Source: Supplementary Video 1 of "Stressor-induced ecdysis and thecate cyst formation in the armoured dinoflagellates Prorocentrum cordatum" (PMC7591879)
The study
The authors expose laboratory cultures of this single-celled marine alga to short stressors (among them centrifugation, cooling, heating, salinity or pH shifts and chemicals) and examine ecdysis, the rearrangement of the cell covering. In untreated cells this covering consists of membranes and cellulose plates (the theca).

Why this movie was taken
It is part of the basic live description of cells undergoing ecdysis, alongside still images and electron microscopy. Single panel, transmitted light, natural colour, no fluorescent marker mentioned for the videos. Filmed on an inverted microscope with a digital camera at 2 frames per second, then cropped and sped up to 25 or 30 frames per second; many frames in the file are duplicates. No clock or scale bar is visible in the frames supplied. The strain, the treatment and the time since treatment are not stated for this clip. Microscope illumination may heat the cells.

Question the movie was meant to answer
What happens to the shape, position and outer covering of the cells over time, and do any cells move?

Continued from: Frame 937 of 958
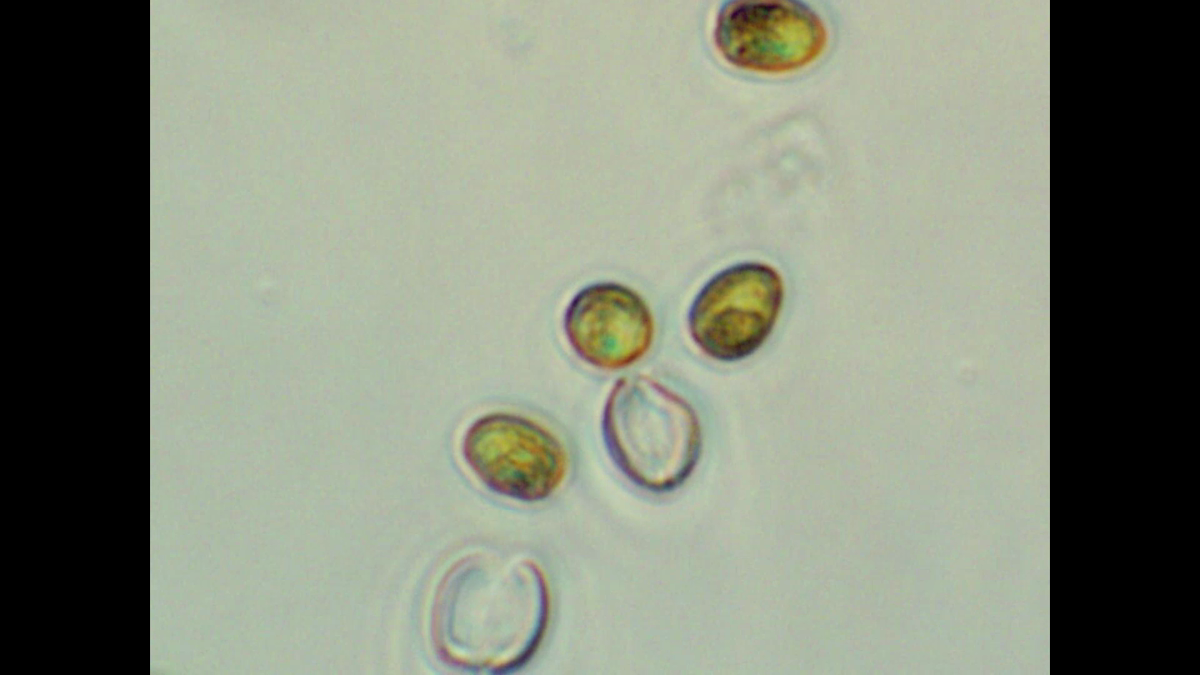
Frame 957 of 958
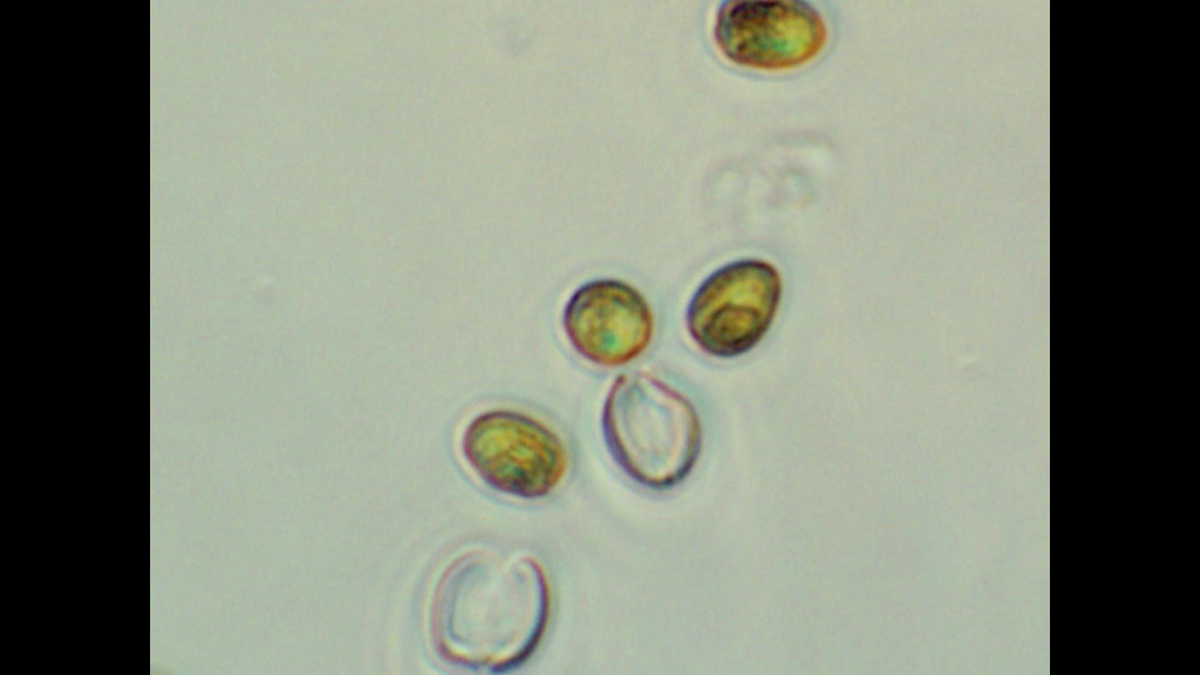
The emerged cell ends the movie resting just outside its theca, so ecdysis has freed it from its armour without visible swimming so far. It keeps its round outline and narrow gap from the rim, and the shell holds its shape. The cells and both thecae shift together very slightly, which is passive drift. The formerly darting cell also stays put, and the body inside it regains a sharper edge, so its earlier blurring probably reflected focus or a slight roll.

The nearly colourless, defocused body beyond that cell lingers in nearly the same place, and its extended end draws in until it looks more compact. Because its lobed form persists across successive views, two overlapping positions now explain it less well. Having travelled and then stopped, it may be a paused organism slowly tilting, or a shell or clump left behind by whatever carried it. The broader shadow does not return.

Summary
*Prorocentrum cordatum* lives inside two stiff cellulose valves and can shed them by ecdysis. The movie joins this process midway: at frame 1 a rounded, pigmented cell already protrudes from one end of its theca. It stays there with almost no progress for over 400 frames, creeps outward from about frame 415, jerks just before frame 443, and slips almost wholly out in two quick steps by frame 457, without visible squeezing. The second step carries the theca with it. The cell stays in contact with the rim, probably tethered, until a gap opens at about frames 803–825, and it ends resting just outside. Both thecae keep their form, apart from views changed by tilting.

One neighbouring free cell moves intermittently, clearly from frame 285, with twitches, rolls and several partial returns; weak flagellar beating is likely. The other free cell never leaves its place relative to the empty theca. A visiting cell swims in by frame 487 and leaves soon after frame 500, and other blurred swimmers pass throughout.

Frame numbers give only rough times. New images arrive about every six file frames, so at the stated 2 frames per second the file would cover roughly a minute and a half, but a cut at frames 695–697 hides further time.

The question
The movie answers partly. It clearly shows one cell leaving its theca (frames 1, 403, 443, 457) and later separating from it (frames 697, 759, 881). The cell stays rounded throughout, while the empty shell remains rigid. The slow common displacement is drift of the whole field, since a dead shell and a resting cell share it exactly, but some cells move themselves: the visitor swims (frames 487–511), and a free cell probably moves under weak flagellar power (frames 285, 559, 635). The emerged cell never visibly swims away. In the study's second video an emerged cell does move about its theca's mouth, slowly, which its legend attributes to heat stress from the microscope; so rest here need not mean that the ability to move is lost.

The movie does not show the theca opening, membrane shedding or rebuilding, or flagella. Whether the other pigmented cells had shed their thecae is uncertain; the flattened form of the active one suits an armoured cell. With no stated treatment or control, the trigger cannot be identified.

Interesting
1. Exit is stepwise: a stall, a slow creep, two quick steps, then lasting contact. A narrow opening and a residual membrane or sticky link could each hold the cell, but the theca's being carried along with the cell in the second step favours a link. Other work on this species also used ecdysed cells still connected to their old thecae (PMC4178496). The sequence is clear, the nature of the link a guess. High-speed imaging with membrane and cellulose stains, followed by electron microscopy of paused cells, could test this.

2. The emerged cell is round and narrower than its theca, and does not visibly swell after leaving. A sphere of its diameter would hold roughly three quarters of the volume of the flattened free neighbour, but cells differ in size and depth is not measured. It may have lost volume, or simply rounded up from a flattened form. The size difference is clear; volume loss is uncertain. Three-dimensional imaging before and during ecdysis, at several salinities, would separate these.

3. Motility differs among nearby cells: one swims, one twitches and swings back, and others rest. Flagellar loss, recovery or glass adhesion could explain this. The difference is convincing, but its link to ecdysis is weak because armour status is unknown. Tracking cellulose-stained cells individually, with flagella imaged at high speed on non-stick surfaces, would test it.

